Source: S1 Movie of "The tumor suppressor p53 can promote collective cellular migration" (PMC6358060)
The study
The authors compare human carcinoma cells with and without the tumor suppressor p53 in several migration assays (Boyden chamber, flat confluent cell layers, and spheroids in collagen), using the bladder line EJ and the colorectal line HCT116.

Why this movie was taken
It is the confluent-layer assay for EJ cells, which carry a Tet-off p53 system. Left panel, "EJ p53 on": no doxycycline, p53 expressed. Right panel, "EJ p53 off": 1 µg/ml doxycycline in the medium, p53 not expressed. Cells were seeded on a collagen-coated soft polyacrylamide gel (1.2 kPa) and imaging began about 24 h later, at 37°C and 5% CO2. The images are phase contrast, with no fluorescent marker shown. The printed clock runs from 00:00 to 48:00 (read as hours:minutes). Images were acquired every 10 min; the file has 145 frames, so movie frames appear to be about 20 min apart. Scale bars 100 µm.

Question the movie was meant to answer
How do cells move within a confluent layer, and does this differ between EJ cells with and without p53?

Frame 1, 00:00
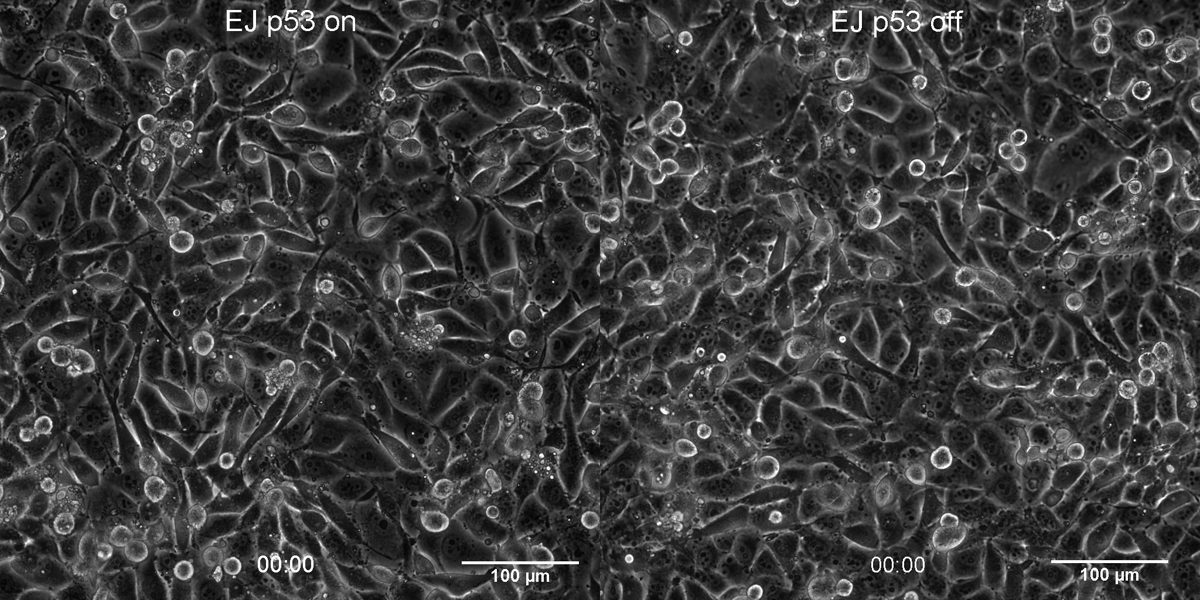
Two confluent sheets of EJ bladder carcinoma cells, one expressing p53 and one with it repressed by doxycycline, are about to show how crowded cells move when there is no open edge to migrate into. Each cell grips the collagen through integrins and pulls on the soft gel with actomyosin, while its neighbours block it, push it or drag it along. Movement therefore depends on the balance between traction, cell-cell adhesion and crowding. p53 is a transcription factor best known for arresting the cell cycle or triggering death, so it could alter motion directly, through adhesion and the cytoskeleton, or indirectly, through cell number and size.

Both layers already cover the gel with almost no gaps. The p53-expressing cells vary widely in shape: broad polygonal cells lie beside spindles whose thin, dark processes squeeze between or over neighbours, which suggests that junctions here are not strictly epithelial. The cells without p53 look somewhat smaller and more tightly packed, with a few very large cells among them, perhaps because they have proliferated more. Round, refractile cells dot both sheets and are at this point more numerous without p53; they could be mitotic, loosely attached or dying, and the granular clusters beside some are probably apoptotic remains. One frame cannot reveal speed or coordination.

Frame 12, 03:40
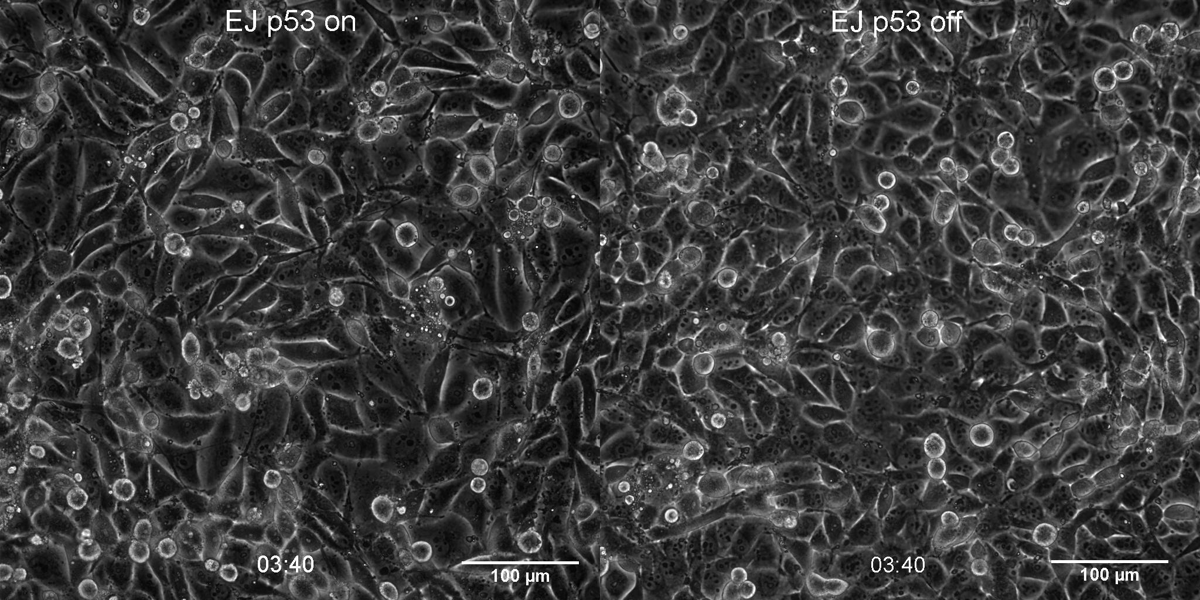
Both confluent layers stay closed but keep rearranging, so crowding has not jammed the cells: they slide past one another, swap neighbours and change shape. In the p53-expressing layer, spindle cells beside the central apoptotic-looking cluster shift and broaden, and little of the original arrangement remains by 03:40. Broad cells and spindles trade positions without leaving lasting gaps, so junctions probably loosen and re-form while actomyosin pulls cells into the space their neighbours vacate.

This motion is local rather than sheet-wide, and it is already faster with p53: the layer shifts locally at a median of about 6 µm per hour, against about 4 without p53. The faster cells could pull harder, grip neighbours less or simply have more room, since the other sheet is somewhat denser. One refractile cell in the p53-expressing layer travels roughly 40 µm while a granular cluster nearby moves much less; the round cell may simply be carried by those beneath it. Cells lacking p53 also rearrange, yet a very large flat cell and some round cells remain nearly in place. A few attached cells round up, perhaps for mitosis, but I cannot follow a clear division.

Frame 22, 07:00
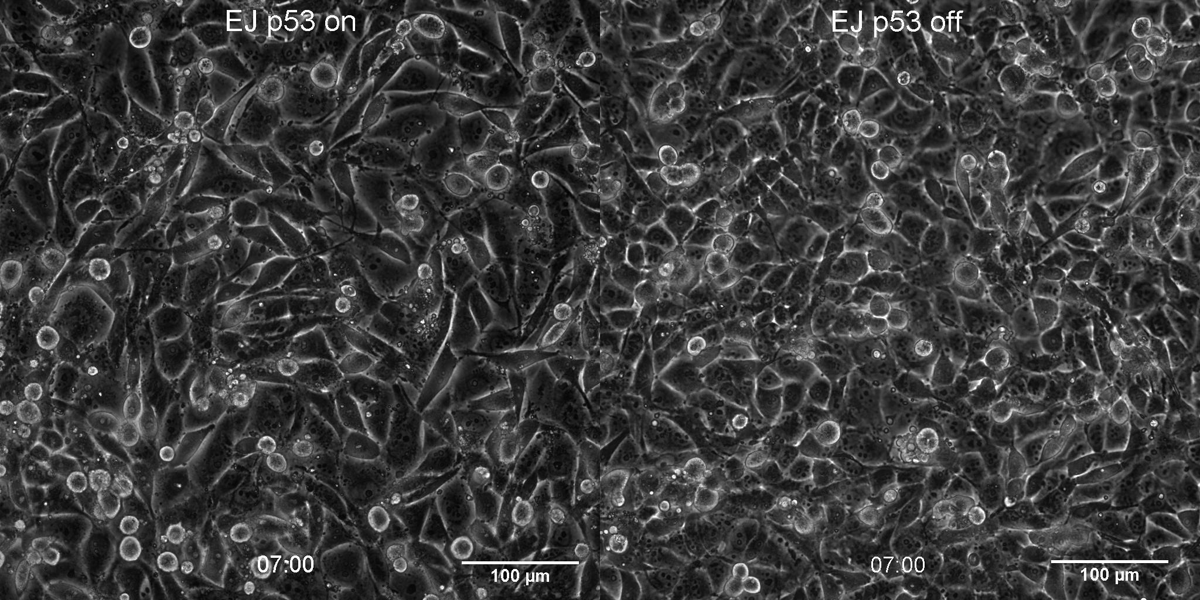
The p53-expressing layer keeps flowing locally while closed, and its cells change shape quickly as they move. Near its far edge, a broad upright cell and its neighbours give way by 06:00 to spindles radiating from one point. By 07:00 a long spindle lies across that spot, so its cells have repolarized or slid over one another within an hour or so. Elsewhere, round cells lying over a very large flat cell shift toward its margin, one probably by 30-40 µm in just over two hours, and expose its polygonal outline. They are probably only loosely attached, so their motion is a poor measure of traction in the sheet.

The layer lacking p53 also rearranges, but much of it now looks like compact cobblestone, and one round-cell trio barely moves. A round pair there gives way to a granular, blebbed cluster between 06:20 and 07:00, probably a death that did not need p53. The two sheets are drifting apart in pace: local speed is now about 7 µm per hour with p53 and just under 4 without.

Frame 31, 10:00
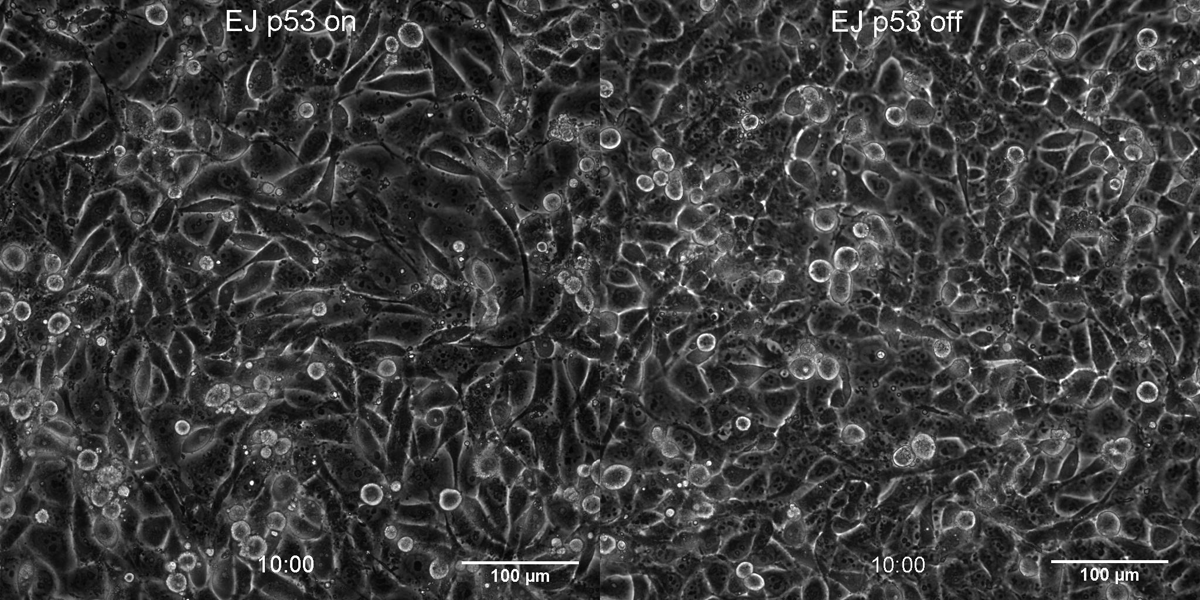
At least two p53-expressing cells probably complete mitosis inside the confluent layer, so neither crowding nor p53 expression has stopped division in every cell. One is a smooth sphere about 30 µm wide at 07:20, two touching lobes at 07:40 and a lower pair by 08:00. Below the fan of spindles, a teardrop-shaped cell at 08:40 is a large smooth sphere by 09:00 and a touching pair by 09:20; by 10:00 the likely daughters are dimmer and elongated. Mitotic cells generally round up by loosening their adhesions and stiffening the actomyosin cortex, and here probably also push their neighbours aside, so division itself can locally reshuffle the sheet. In EJ cells with tetracycline-regulated p53, switching p53 on generally arrests growth and brings on senescence (PMC2864751). These cells may already have been committed to division, or have escaped arrest.

Around them, broad, flat cells occupy much of the area, while the long spindle thins into a dark strand and another draws out into a curved process roughly 100 µm long, probably by crawling and stretching between or over neighbours. The layer lacking p53 stays compact and mostly cobblestone while its cells and overlying round cells rearrange locally.

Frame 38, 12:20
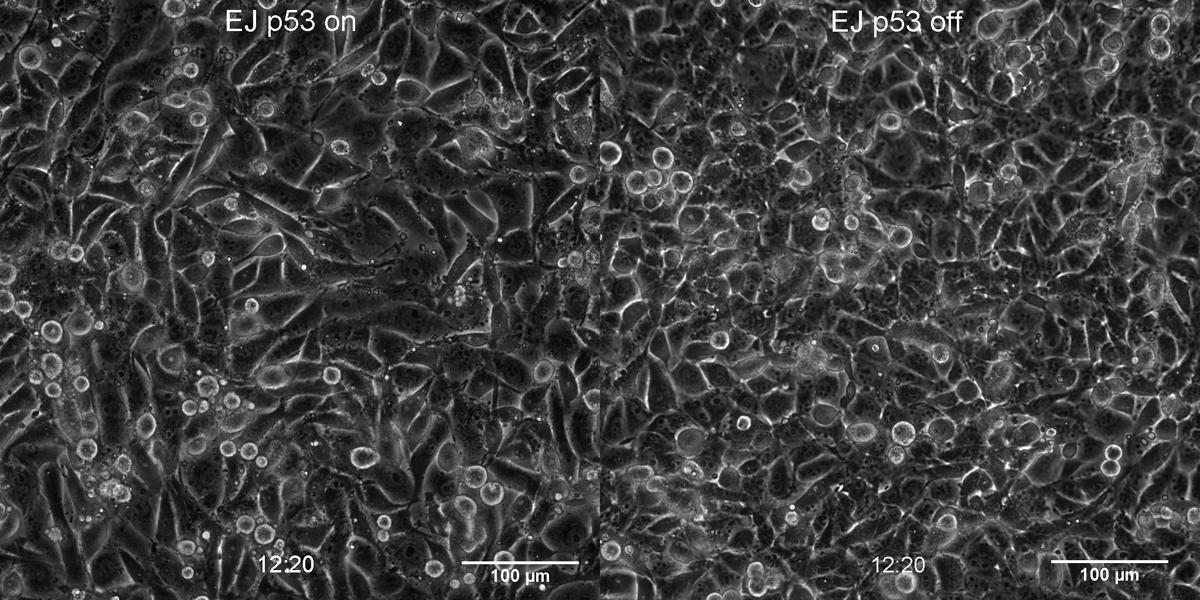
The p53-expressing cells keep remodelling their shape as they exchange places, and some neighbours now lie in parallel. The roughly 100 µm curved process straightens and thins by about 11:40, then is no longer recognisable by 12:20, with broader cells where it lay. It was probably retracted as its adhesions released, although it could have slipped beneath neighbours. Where the 09:00 division took place, round cells brighten again at 10:20-10:40 and dim by 11:20, so the likely daughters may grip only gradually. Near the opposite edge, polygonal cells give way to parallel spindles, while a central patch aligns along another axis. Crowded elongated cells often line up through contact and steric packing; shared orientation does not establish that they travel together.

Nearby granular clusters loosen into separate round cells and blebbed fragments, consistent with death and shedding, or with passive scattering by the moving layer below. In the layer lacking p53, one round-cell group stays almost in place while the central column breaks up and disperses. The sheet remains mostly cobblestone and now shifts locally at about 3.5 µm per hour, less than half the pace with p53 (about 8), so the contrast is in motion as well as in shape and packing.

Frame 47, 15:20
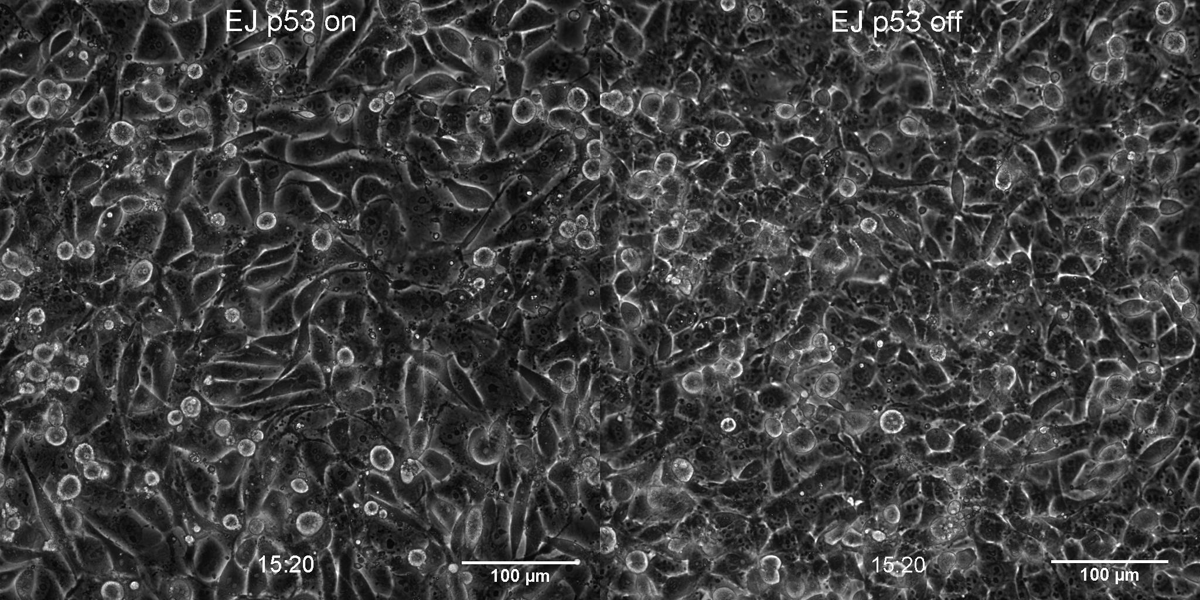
The p53-expressing sheet keeps forming and dissolving small aligned groups, behaving more like a fluid of elongated cells than a stream. A fan of spindles gathers around one point from about 13:20, is clearest near 14:20 and has broken up by 15:20. Meanwhile, a stack of parallel spindles forms in the lower half of the layer, and broad cells above the fan's former site give way to sinuous ones. Steric packing probably aligns neighbours briefly, before independent protrusion and traction pull them apart.

Several round cells stay grouped above this changing layer, so they remain poor reporters of sheet motion. The earlier granular cluster there gives way partly to smooth round cells by 13:20, so not all of it was necessarily dying.

In the layer lacking p53, two isolated round cells move only about 10-15 µm in three hours, while a previously stable group loses its compact arrangement. Thin, dark processes also cross this mostly cobblestone layer, so elongation does not require p53.

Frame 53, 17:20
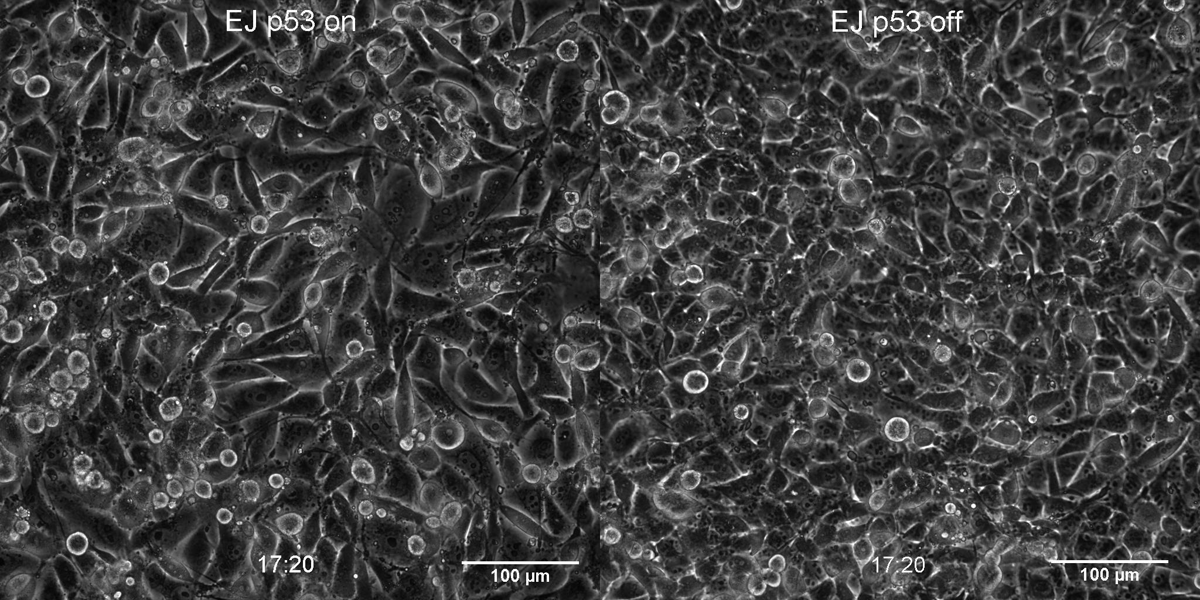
The p53-expressing sheet holds one aligned group together while reorganising around it. The stack of parallel spindles lasts until about 17:00 and its cells only then broaden noticeably, so my description of alignment as brief does not fit every group. Close by, cells converge on another fan point by about 16:20, and broad, flat cells with visible nuclei spread beside it. Such cells have probably gained spread area as neighbours stretched or slid away. Along the lower margin, domed cells give way by 17:20 to a cluster of small round, partly blebbed cells, suggesting detachment or death. Another cell rounds progressively into a bright sphere, perhaps entering mitosis, though I see no division.

The layer lacking p53 remains cobblestone with fewer round cells on top, and its granular patch disperses by about 16:40. Those cells may have reattached or drifted away. Two isolated round cells shift only about 8 and 16 µm in two hours, but they may not report the sheet's own motion.

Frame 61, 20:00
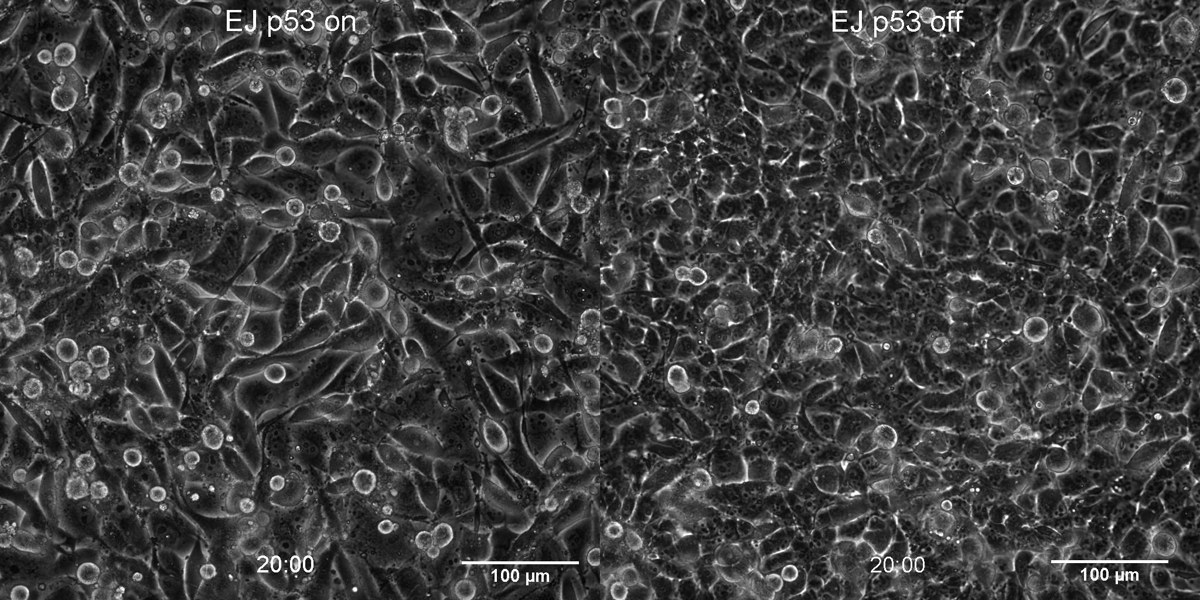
The p53-expressing cells repeatedly trade adhesion for roundness and back, so rounding here does not always mean division or death. The bright sphere I flagged as perhaps entering mitosis instead lowers into a dome with a visible nucleus by 18:20 and flattens further by 19:00, with no division visible. It probably regained adhesion, and spindles occupy its site by 19:40. Conversely, a lens-shaped cell on the spindle stack at 18:40 contracts into a small sphere by 19:40, through detachment or possibly mitotic entry. Beneath it, the stack broadens, then re-forms at an oblique angle: alignment persists but its axis turns, probably as cells pull and steer one another. Thin, dark processes cross the broad, flat cells nearby by 20:00.

The layer lacking p53 stays compact while some of its cells divide. One sphere present at 17:20 is split into two lobes at 17:40. Another, round at 17:40, is a touching pair at 18:00 and almost flat by 18:40, so its likely daughters squeeze back into the sheet within an hour. A third sphere becomes a touching pair by 18:20 that separates slightly by 19:00, although a neighbouring loose cell could have drifted alongside.

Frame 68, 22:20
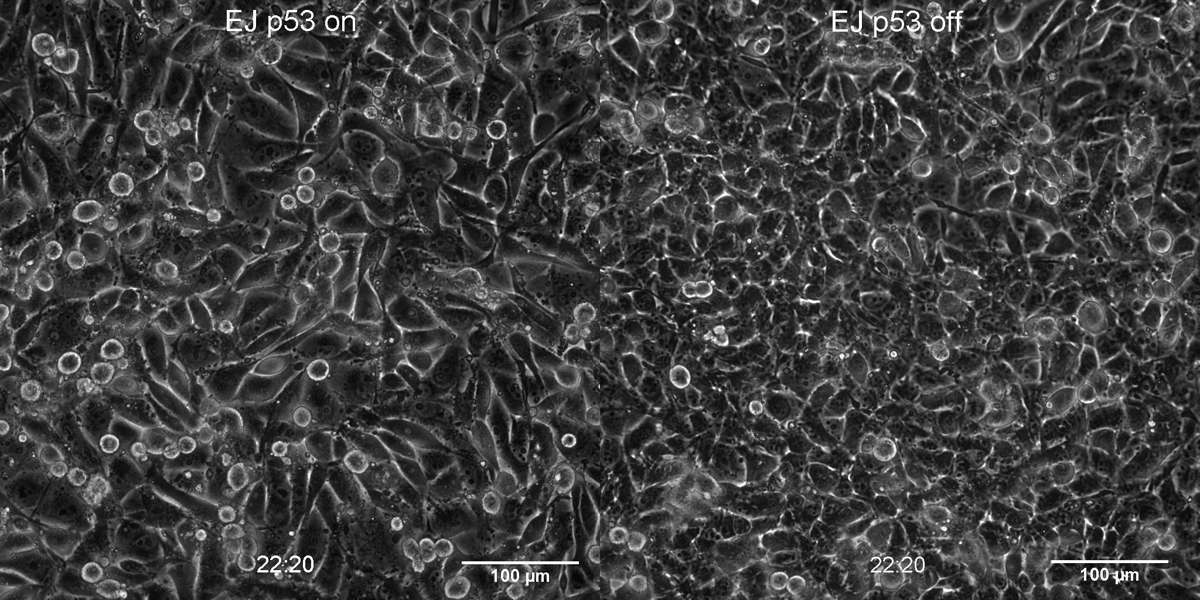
Round p53-expressing cells can recover full attachment, and this interval gives a second clear case. The small sphere that contracted on the spindle stack by 19:40 stays bright until about 20:40, becomes oval by 21:20 and is a flattened, lens-shaped cell with a visible interior by 22:20. It has not divided, so it probably rebuilt adhesions and spread between its neighbours about three hours after letting go. Nearby, another cell probably divides: a broad dome at 20:20 is bilobed at 20:40, two touching, similar-sized spheres by 21:20, and a pair roughly 40 µm apart by 22:20. One of the two is already dimming there while the other stays round, so the likely daughters regain adhesion unevenly.

Beside them, spindles gather into a parallel group converging on one point by about 21:20 and persist there. Farther across, a dark spindle gives way to a three-armed shape, suggesting protrusions competing between directions.

The layer lacking p53 remains tightly cobblestoned. One touching pair on it stays round and shifts only about 13 µm, which fits loose attachment better than daughters respreading promptly after division.

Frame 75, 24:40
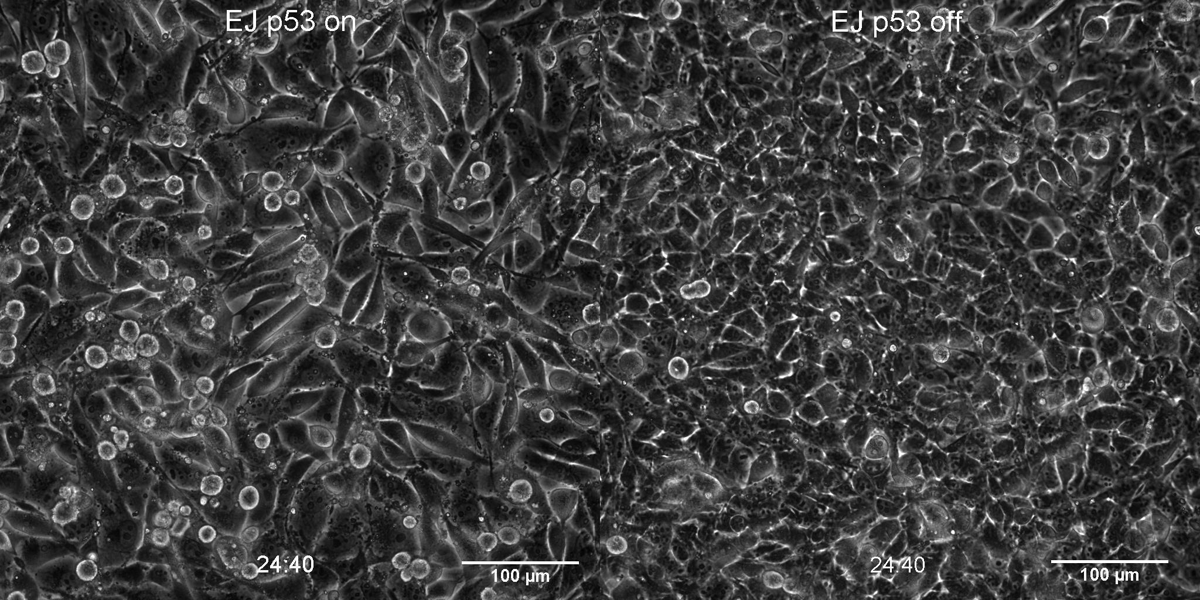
The p53-expressing cells keep making short-range order while individual cells cycle between flat and raised states. Near the centre of the layer, spindles gather into an oblique parallel stack from about 23:20 that is well packed by 24:40, probably as neighbours steer one another and pull along a shared axis. Above it, a large dome-shaped cell loses its raised outline by 24:00, probably by respreading or slipping under neighbours. Beside the stack, a flatter oval cell swells into a smooth dome between 24:00 and 24:40. That cell could be entering mitosis or only loosening its adhesions. Two round cells riding on the layer become a granular, blebbed cluster by 24:40, which suggests death but is not proof of it.

In the layer lacking p53, a bright round pair loses refractility between 23:20 and 24:00, leaving a low dome, so reattachment probably does not need p53. Another touching pair barely moves, and one sphere shifts only about 8 µm. Beneath them, the cobblestone layer stays closed and tightly packed.

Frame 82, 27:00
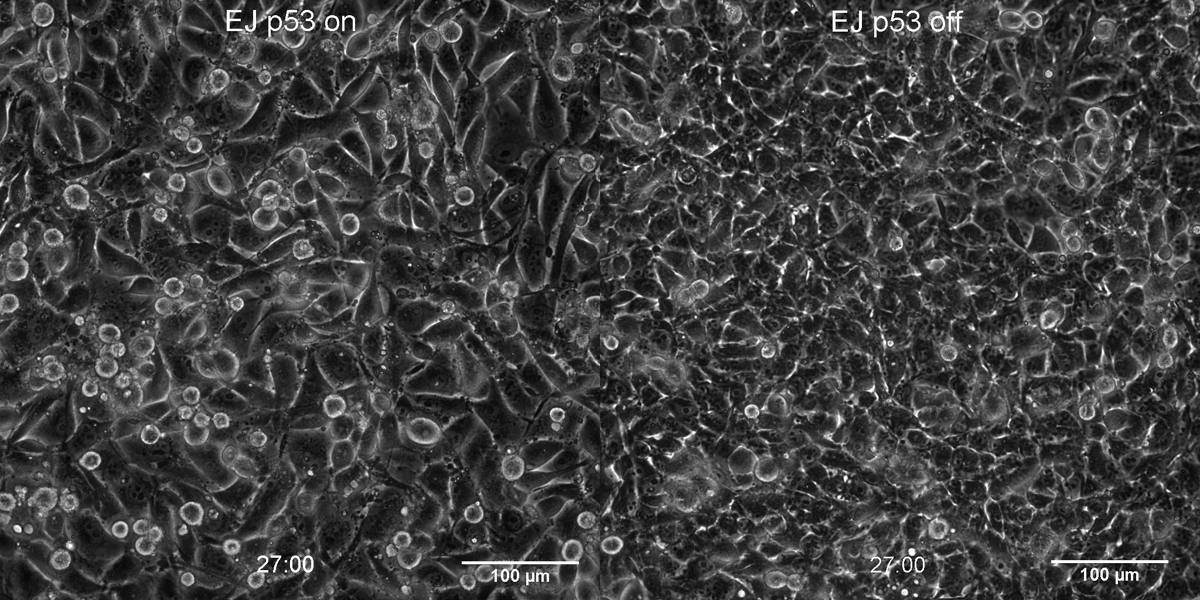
The p53-expressing cells dissolve one aligned group while building another, so alignment here still lasts hours, not days. The oblique spindle stack holds until about 25:20, breaks up by 26:00 and gives way to broad cells, some raised into smooth domes by 26:20. Neighbours probably lost their shared axis as individual cells shortened and loosened their adhesions. Near the layer's outer edge, long upright spindles appear by 26:00 and persist beside a very broad, flat cell. The dome I suspected of entering mitosis seems to lower again by 27:00 without a visible division, so loosened adhesion now looks likelier. Above the layer, one granular, blebbed cell remains, consistent with death.

In the layer lacking p53, a bright sphere present until 25:20 becomes a bilobed pair by 26:20 and is flatter by 27:00. This sequence suggests division followed by respreading, though I cannot see chromosomes separate. The sheet itself is slowing as it packs: local speed is near 2 µm per hour, down from about 4 at the start, while the p53-expressing layer has risen to about 9. Crowding probably leaves the cells without p53 less room to change places, and another sphere there shifts only about 4 µm.

